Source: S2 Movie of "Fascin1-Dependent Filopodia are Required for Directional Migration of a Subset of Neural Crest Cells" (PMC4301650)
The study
The authors made TALEN-induced null mutations in zebrafish fscn1a, which encodes the actin-bundling protein Fascin1, and ask what the gene does in the protrusions and migration of neural crest cells in living embryos.

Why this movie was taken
It is the mutant half of a pair; S1 Movie shows the same view in an embryo without the mutation. The embryo here is a maternal/zygotic fscn1a null (neither mother nor embryo supplies functional Fascin1), at 26 hours post fertilization. It carries Tg(sox10:rfpmb), a membrane-bound RFP in sox10-expressing neural crest cells, so the grey signal outlines cell membranes and their protrusions. Lateral view of cranial neural crest stream 2, including its leading edge; single panel, one channel. Live confocal z-stacks, 60X water objective, per the methods every 4 min for one hour; the file has 15 frames. No clock or scale bar is printed.

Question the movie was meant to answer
What do the membrane protrusions at the leading edge of this stream look like in the mutant, and how do they and the cells change over time?

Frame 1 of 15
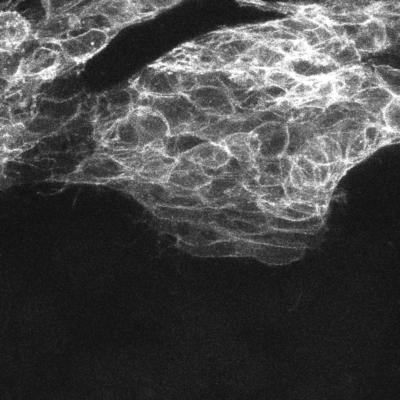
Cranial neural crest cells leave the dorsal neural tube and migrate ventrally in streams; stream 2 supplies the second pharyngeal arch, which forms much of the jaw-support skeleton. In migrating crest generally, Arp2/3-branched actin pushes out broad lamellipodia, while parallel filaments bundled by Fascin form stiff filopodia that are thought to probe matrix, neighbours and guidance cues. This embryo has no functional Fascin1 from mother or zygote, so the movie tests which protrusions the crest can still build and whether its cells keep moving and changing shape without that bundler.

The stream has already assembled into a cohesive mass, so the mutation has not blocked delivery of crest cells to this region. Membrane RFP outlines rounded and polygonal cells packed in its interior, whereas the front cells are flattened and stretched along the border. That border is mostly smooth, with few long, straight filopodia. Some protrusion remains: a thin curved process and a short spike leave the margin beside the lobe, fine faint projections fringe one flank, and a small tuft of short projections stands on the other. A faint thread also lies beyond the lobe tip, but it has no visible base, so it may not be a filopodium of these cells. A sparse edge fits weakened filopodial bundling, but one frame without the control cannot establish a deficit, and the faintest filopodia may be below detection.

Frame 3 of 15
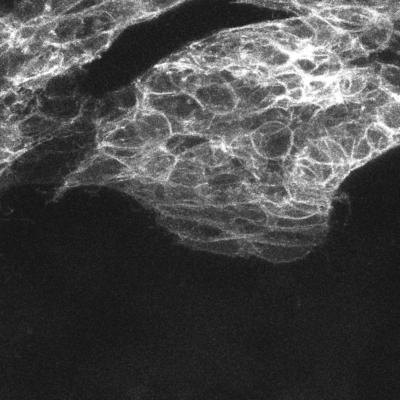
Front cells keep remodelling their membrane without Fascin1, but over about 8 minutes this protrusive activity does not carry the stream forward. At the corner beside the lobe, the thin curved process and spike give way to a few short branched projections, then to one tapered, forked tip. Fine projections along the nearby flank of the lobe come and go, leaving a smoother edge. On the opposite flank, the tuft persists and trails a long, thin, hooked process. Turnover this fast suggests that actin assembly continues. The bent shape would fit poorly bundled, flexible filaments, but filopodia in the control embryo also bend and kink, so shape alone does not report the missing bundler.

The flattened front cells stay stacked along the lobe, whose tip barely moves. Behind them, one cell shows an increasingly complete, round outline, perhaps rounding for mitosis or shifting through the imaged depth; no division is visible in it.

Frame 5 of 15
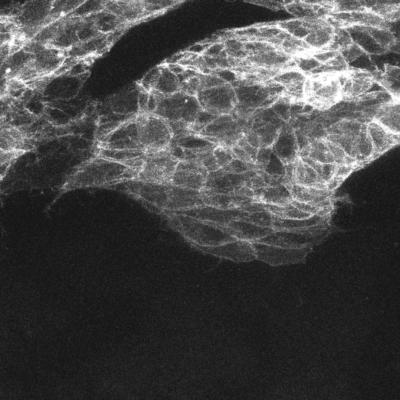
Crest cells in the stream's interior keep rounding and changing shape while the front stays nearly in place. Within the most strongly labelled cluster, one cell rounds up into a complete sphere by the current frame, probably as cortical actomyosin contracts before mitosis, with no division yet. The cell that had rounded up behind the lobe loses its circle within about 4 minutes and is replaced by a pale ring beside a dimmer profile, then by irregular outlines wedged among neighbours. Mitotic rounding followed by division could do this. However, the dimmer profile sits where a dim patch already lay inside the circle, and no cleavage furrow was caught, so cells overlapping or shifting in depth explain it as well.

At the margin, the mutant cells still make slender protrusions. The corner process lengthens into a thin, bent filament, the hooked process on the opposite flank shortens back to the tuft, and faint fine extensions appear on the same flank and beneath the lobe. Fascin1 loss therefore does not abolish filopodia-like processes; other bundlers probably compensate. The leading cells' rounded edge turns angular, suggesting local membrane extension and tension, with little net advance.

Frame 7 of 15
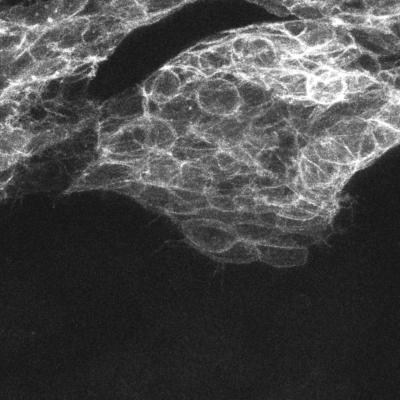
The mutant crest cells redistribute their protrusions rather than advance. Over about 8 minutes, the corner process withdraws in steps to a faint stub, while fine filaments, some bent or forked, appear along the lobe's near flank and beneath its tip, and the tuft on the opposite flank spreads into several thin, branching projections. Assembly and retraction therefore both continue without Fascin1, and the front is less bare than at the start. Part of this gain could reflect sharper imaging of the front, since cell outlines there also become clearer. Short-lived filaments with no net advance could mean probing without lasting traction, but filopodia normally turn over too, and the control stream's tip does not advance in its hour either.

At the front itself, a flattened cell just behind the lobe tip swells from a thin lens into a plump oval, probably beginning to round for mitosis. The angular leading cell becomes blunt again, so the tension I inferred was at most transient. Deeper in the stream, another cell changes from polygonal to a large, complete circle, also probably mitotic rounding driven by cortical actomyosin. Neither has divided.

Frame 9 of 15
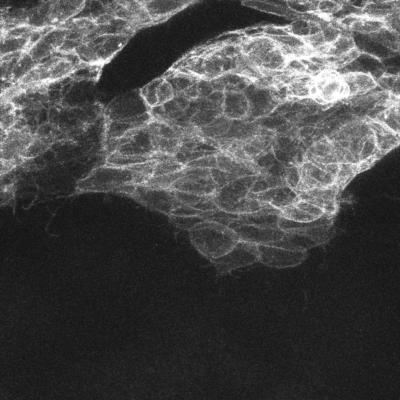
Crest cells are dividing without Fascin1. The cell that had rounded up deep in the stream becomes two touching circles within about 4 minutes, and both turn more angular by the current frame as they fit among their neighbours. A second rounded cell, beside the unlabelled gap, elongates and then shows two small compartments, which is probably anaphase lengthening followed by cytokinesis. With this sequence, division is the best reading. Proliferation is therefore adding cells while the front makes little progress. The swelling front cell behind the lobe tip is now almost a circle, and the leading cell squeezed against it draws into a blunt point with a short fringe, perhaps partly because its rounding neighbour pushes on it.

Protrusions shift sites again. The corner regrows a long, thin process, and a curled filament appears nearby, though the neighbouring crest cells could own it. Filaments on the lobe's near flank largely vanish and the opposite tuft shortens. So mutant cells can extend long filaments, but few at once. Their curling is compatible with weak actin bundling, but control filopodia also curl and kink, and membrane label cannot show filament packing.

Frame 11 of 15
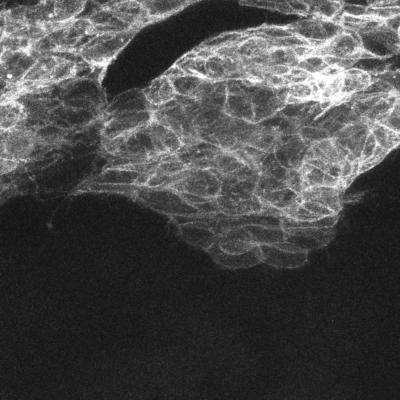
Division reaches the leading edge itself in this Fascin1-null stream. The large rounded cell just behind the lobe tip gives way within about 4 minutes to two small, adjoining round profiles. By the current frame both have flattened and wedged among the front cells, one against the lobe's near flank. That order fits cytokinesis followed by daughters respreading, though no furrow was caught. As the round cell splits, the leading cell beneath it loses its blunt point and fringe and becomes smooth and rounded, so the front gains a cell but still does not advance. In the interior, the strongly labelled sphere that had stood for about 16 minutes loses its outline; no two daughters are clear among its crowded neighbours, so division, respreading or a shift in depth could explain it.

Protrusions elsewhere persist. The tuft on the opposite flank lengthens into several fairly straight, nearly parallel projections, and a straight, strongly labelled spike strengthens below the cluster that held the sphere, unless it is a membrane fold seen edge-on. Mutant processes are therefore not always bent. Near the corner, the curled filament is replaced by a straighter one with a swollen tip, possibly membrane gathering during retraction.

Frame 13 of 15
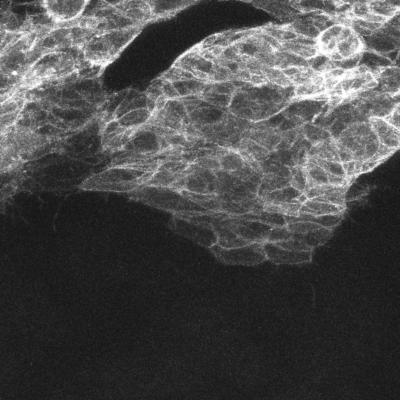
The crest cells keep cycling and reshaping while the front holds its position. Near the unlabelled gap, one cell becomes a strongly labelled sphere within about 8 minutes, probably entering mitosis. It contains several membrane-bright compartments, so dying, blebbing or engulfed material is possible, as is overlap with neighbours in the projected stack. Near the far flank another outline looks rounder, but cells overlap heavily there and its state is uncertain. Neither divides here. The smaller front daughter loses its oval outline among its neighbours, while the leading cells turn angular again, suggesting edge tension without net advance.

Without Fascin1, protrusions persist but change form. The parallel projections on the opposite flank splay into a curved, frayed fan, and the interior spike becomes kinked at the end of a broader arm; its persistence makes a chance membrane fold less likely. Near the corner, the filament loses its swollen tip but stays about as long as a rounded cell is wide; it hooks at its end, then straightens, and its base now traces to the corner cell. The faint thread beyond the lobe tip is still there, at nearly the same place ahead of the tip as at the start and still with no base. That persistence makes a freshly extended filopodium unlikely; its owner is unknown.

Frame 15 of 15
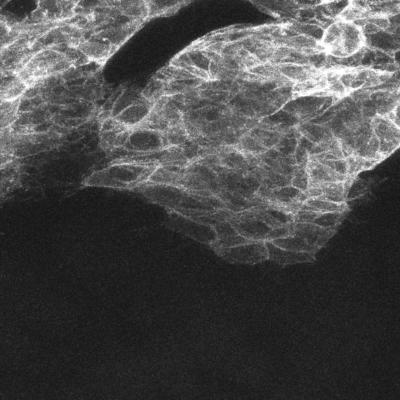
By the end of the hour, the Fascin1-null crest cells are still remodelling their edge and the front has hardly advanced: once whole-field drift is removed, the lobe tip ends within about a tenth of a cell diameter of where it began. Near the corner, the long filament withdraws within about 4 minutes to a short, bent process, which then fades and straightens. The faint thread beyond the lobe tip dims and is then lost; since it never showed a base, this need not be retraction by a front cell. A front cell draws its far corner into a point, with faint short projections beneath the tip. Only the opposite flank keeps a cluster of fine projections, so this edge still assembles protrusions, but long ones remain sparse.

In the interior, the kinked spike is replaced by finer strands crossing neighbouring cells, suggesting continued contact remodelling. The labelled sphere by the gap stays intact with fewer internal compartments, which argues against fragmentation but leaves mitosis unproven. The outline that looked rounder near the far flank is lost among angular, overlapping ones; without two clear daughters, division or a depth shift could explain it.

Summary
Stream 2 crest cells move as a cohesive group toward the second arch, using actin to push out membrane and test their surroundings. In this Fascin1-null embryo the stream had already formed, and over about 56 minutes its flattened front cells kept reshaping with no net advance. Thin processes grew, bent, forked and withdrew, often between 4-minute frames. The corner process lengthened by 16 min, shrank to a stub by 24 min, regrew by 28 min, and a long filament there lasted until 48 min. The opposite flank carried projections throughout, which lengthened by 40 min and later splayed.

Two interior cells divided, or very probably did, at 24–32 min. A front cell behind the tip rounded from about 16 to 32 min, gave way to two small profiles at 36 min, and these then wedged among the front cells. An earlier apparent division at 8–16 min is doubtful. Actin assembly, cell rounding and probably cytokinesis therefore continue without Fascin1, presumably with help from other bundlers. One strongly labelled interior cell stayed round for about 16 min before its outline was lost, and a second sphere near the gap remained undivided at the end.

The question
Mutant leading-edge cells still make slender, filopodia-like protrusions, but long ones are sparse and clustered at the corner and flanks, while the tip stays largely smooth (frames 1, 5, 9, 15). In the control movie, S1, filopodia stand all along the edge, including the tip, in every frame examined. Even after the control's contrast was lowered and the mutant's noise added, roughly two to three times as many processes crossed a line a quarter of a cell diameter beyond the control edge, and the gap was wider for longer ones. So fewer and shorter protrusions is the likely phenotype, although this is one embryo of each kind, and faint filaments are harder to see in the mutant.

Shape does not separate the two. Mutant processes can be bent, curled or straight (frames 5, 9, 11), and many control filopodia are kinked or curved. Nor does advance: neither stream's tip moves forward in its hour, so holding still cannot be blamed on losing Fascin1, and an hour is too short to judge migration. Four-minute sampling misses fast turnover, so filopodial lifetimes are not settled.

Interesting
1. A cell just behind the tip rounds and probably divides, and its daughters rejoin the front (frames 5–11). The leading cell pressed against it formed a point and fringe while the neighbour was round and lost them as it divided. The round cell may push its neighbour outward for a time. I am fairly sure of the division and unsure of the link. Nuclear and membrane labels at 30-second intervals would test both.

2. The opposite flank keeps projecting from nearly the same place while the tip stays mostly smooth. A local matrix or guidance cue may sustain actin assembly there. The persistence is clear, but the cause is a guess. Sparse labelling would show whether one cell owns the site, and an F-actin reporter with matrix staining or cue disruption would test the cause.

3. An interior spike (frame 11) later gives way to fine strands crossing neighbours (frame 15). Crest cells may probe one another within the stream without Fascin1. My confidence is low, because membrane folds could look similar. Mosaic two-colour labelling, in mutants and controls, would identify each strand's owner.

4. A faint thread with no visible base keeps its place beyond the tip from the first frame until it is lost at the end. It may not belong to the front cells at all. Deeper stacks and a brighter membrane label would show whether it connects to them.

